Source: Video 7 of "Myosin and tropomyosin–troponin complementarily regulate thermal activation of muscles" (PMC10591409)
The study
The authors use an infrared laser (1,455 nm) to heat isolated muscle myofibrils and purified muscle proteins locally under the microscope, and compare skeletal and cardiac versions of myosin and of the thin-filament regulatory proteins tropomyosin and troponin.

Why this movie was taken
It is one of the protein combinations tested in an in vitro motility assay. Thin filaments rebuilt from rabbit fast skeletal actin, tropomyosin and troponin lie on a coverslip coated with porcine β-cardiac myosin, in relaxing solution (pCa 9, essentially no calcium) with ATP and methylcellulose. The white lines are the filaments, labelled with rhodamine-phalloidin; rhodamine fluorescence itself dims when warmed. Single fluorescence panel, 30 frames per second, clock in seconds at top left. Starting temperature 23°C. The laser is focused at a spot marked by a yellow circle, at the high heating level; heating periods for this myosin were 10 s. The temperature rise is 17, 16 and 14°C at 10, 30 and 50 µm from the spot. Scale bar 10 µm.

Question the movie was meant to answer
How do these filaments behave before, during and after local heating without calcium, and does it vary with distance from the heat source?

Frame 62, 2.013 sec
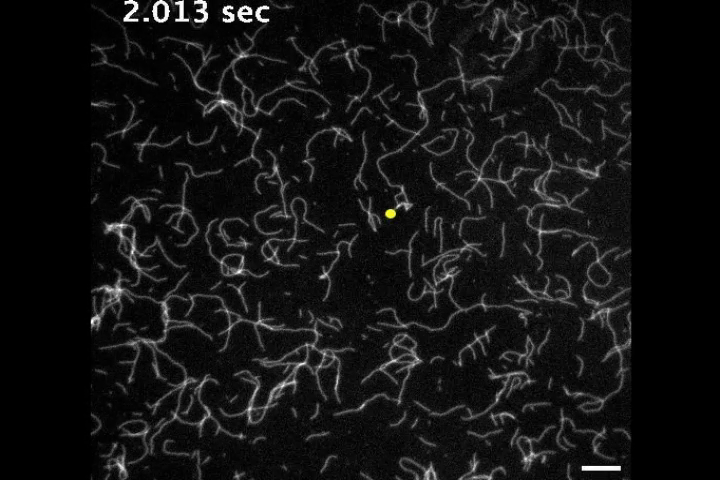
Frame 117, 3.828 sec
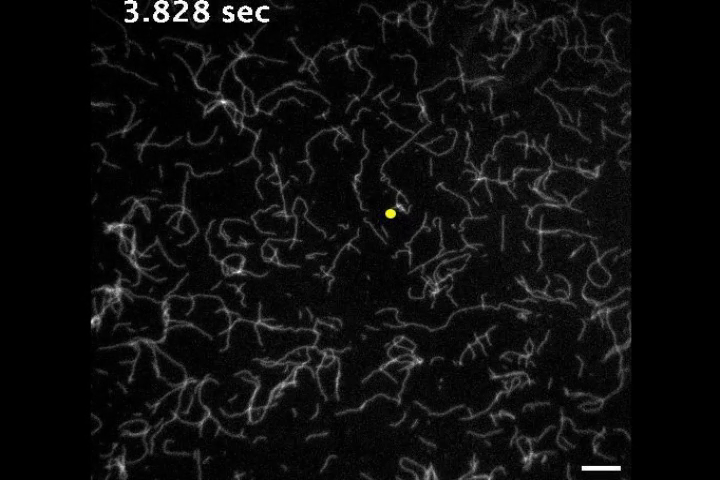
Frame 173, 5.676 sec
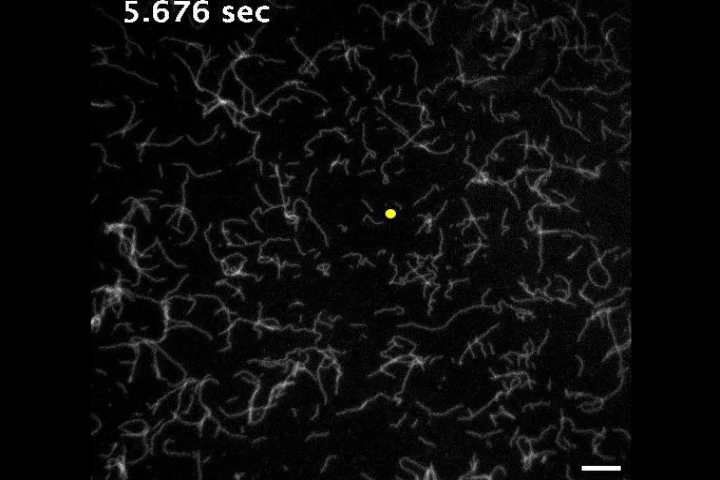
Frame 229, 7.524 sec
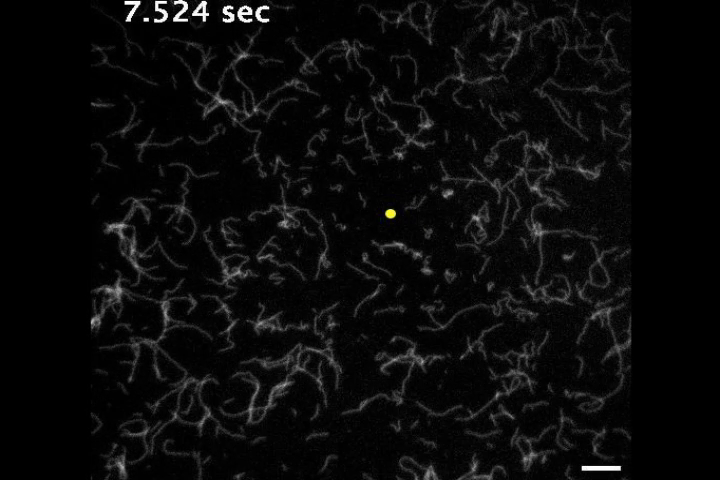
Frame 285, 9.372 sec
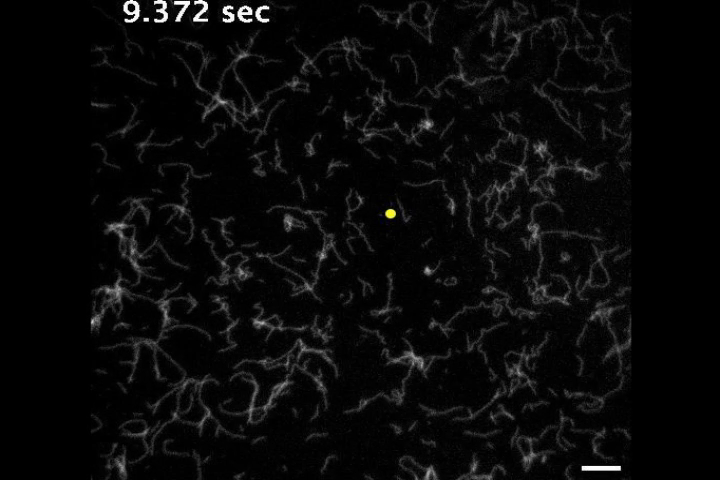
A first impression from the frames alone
Slow switch-on, almost immediate switch-off. Seen: clear shifts need about 0.7 s after the laser starts, whereas free pieces stop within about 0.1 s of its end, while the rhodamine is still recovering. Two explanations compete. If the activation temperature lies close to the heated plateau, a slowly settling rise crosses it late and a fall crosses it early, with no molecular asymmetry. Or activation needs several heads to bind before tropomyosin opens, whereas re-blocking is quick. An early stop also argues against bound heads latching the filament on for long.

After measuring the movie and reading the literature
Warmed muscle filaments start late, stop at once
Calcium-free muscle filaments on heart myosin stop within about 0.1 second when a heating laser goes off, as cooling below their known threshold predicts, but most hardly move during the first second of heating, which is later than their temperature alone predicts and whose cause this movie cannot settle.

The asymmetry is real, but start and stop need different explanations.

In this calcium-free mix of skeletal thin filaments and β-cardiac myosin, I followed filaments that were already isolated when the laser came on. At 25-45 µm, 0 of 24 had moved 0.4 µm by 0.7 s, 2 of 24 by 1 s and 9 of 20 by 2 s; nearer the spot there are only five to follow, and 0 of 3 kept had moved that far by 1 s. When the laser ended, objects near the spot moving faster than 2 µm/s fell from 9 of 13 to 2 of 16 and then 0 of 15 in windows starting one and three frames after the last heated frame. The dye was still recovering.

The stop is ordinary. One frame of cooling brings filaments to roughly 26-30°C, and the paper found 0 of 34 mobile at 31°C. No molecular speed difference is needed. Bound heads do not keep these filaments running beyond about 0.1 s (0 of 15; 0 of 17 in Video 8).

The start is only partly ordinary. Filament brightness suggests about 33°C at 0.1 s and 38-39°C at 0.7 s, so warming does cost time. But the paper's steady speeds then predict 1.3 µm by 1 s at 25-45 µm; the median is 0.11 µm, and 0 of 24 filaments reach half the prediction. Video 8, with the same myosin, also falls short (2 of 42 reach half). This counts against the simple threshold, which had seemed to fit the ensemble timing. Speed then climbs from 1.2 to about 5 µm/s between 1 and 7 s.

Across five other movies the asymmetry is clear only in Video 8; it is slight in Video 2, mixed in Video 3, and absent or reversed in Videos 5 and 6. That fits higher thresholds, slower heart myosin, or more pinning, and does not separate them.

The cause of the extra hold-up is untested. Tangles strain, break and release pieces, so mechanical pinning is the favoured reading. Slow recruitment of heads or cooperative opening remains possible, and the paper's speeds, measured after 1 s on hand-tracked filaments, may not represent pinned ones.

In the parts I read, the paper reports thresholds, speeds and a ~0.5 s thermal plateau, but no start or stop times. Two earlier papers from the group that might contain them were not available to me. The deciding test is bare actin, pre-freed short filaments and a second heating pulse in the same 10 s protocol: pinning predicts a prompt second start, slow recruitment a repeated delay.

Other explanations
1. Simple threshold as the whole explanation (about 15%). For: accounts for the stop, and for the rough order across movies. Against: the roughly 10-fold displacement shortfall at 1 s.
2. Slow cooperative opening, or slow recruitment of β-cardiac heads, with fast re-blocking (about 25%). For: residual lag and acceleration in both β-cardiac movies, short lag in most skeletal-myosin movies. Against: not separable from pinning; V2 and V3 also fall short of prediction in most kept tracks (V3 5 of 16 reach half at 25-45 µm, V2 0 of 4), though their fast filaments are often lost.
3. Slow residual warming. Cannot explain the first second unless brightness misreports temperature by several degrees; a 1-2°C drift could help the 1-6 s rise, since 38 to 40°C nearly triples speed. About 30% as a contributor there.
4. The paper's mean speeds are not those of the pinned majority (measured after 1 s, hand-tracked, averaged). Likely a contributor; makes my prediction too high.
5. Heat strips troponin-tropomyosin (about 10%). Against: bare F-actin would creep 0.66 µm in 1.65 s at 23°C; near filaments creep a median 0.15-0.22 µm, maximum 0.74. That is above the 0.05 µm before heating, so a minority is not excluded.
6. Bound heads holding filaments on after cooling: not seen beyond about 0.1 s (0 of 15 here, 0 of 17 in V8). It could still act above threshold.
7. Detection bias: late free pieces move faster, so their stop is timed more sharply. True in part.

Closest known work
PMC10591409 (source, opened): same assay; gives thresholds, speed-temperature curve, ~0.5 s thermal plateau and reversibility. Left as new: start later than those numbers predict, stop within about 0.1 s, speed still rising for several seconds.
PMC7179743 (opened at passages): review; 0.2 s heat pulses reversibly shorten rat myocytes, and cardiac thin filaments slide above ~35°C without calcium. Same threshold idea; no start/stop timing in the passages read.
Ishii et al. 2019 and Oyama et al. 2020, cited there, were searched for and not found in the open archive, so they may hold this timing and are untested.
PMC11929500 and PMC12023885 (listings only; not opened): relaxation in intact muscle; β-cardiac SRX-DRX exchange faster than ATP turnover.

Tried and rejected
Whole-ring brightness as thermometer: filaments leave the hot zone. Pixels static through the entire movie: only 44 inside 30 µm; replaced by pixels static over the first second, and separately after off. In the inner 15 µm that on-signal exceeds the off-step by 1.5 times (bleaching, motion or focus), so it was scaled to its own 1 s value; scaling to the off-step would mean faster warming and a larger shortfall. My first forward prediction used the 30-60 µm curve and ensemble timing and seemed to match; withdrawn as a full explanation after a check. Tracks in V2, V3 and V6 lose many fast filaments, so they are weak controls. The 0.02 s on-times at 30-45 µm in V7 and V8 come from the dimming step. Not done: start and stop temperature of the same filament (pieces move or break); myosin density, heating level or F-actin in this combination (no such movies).

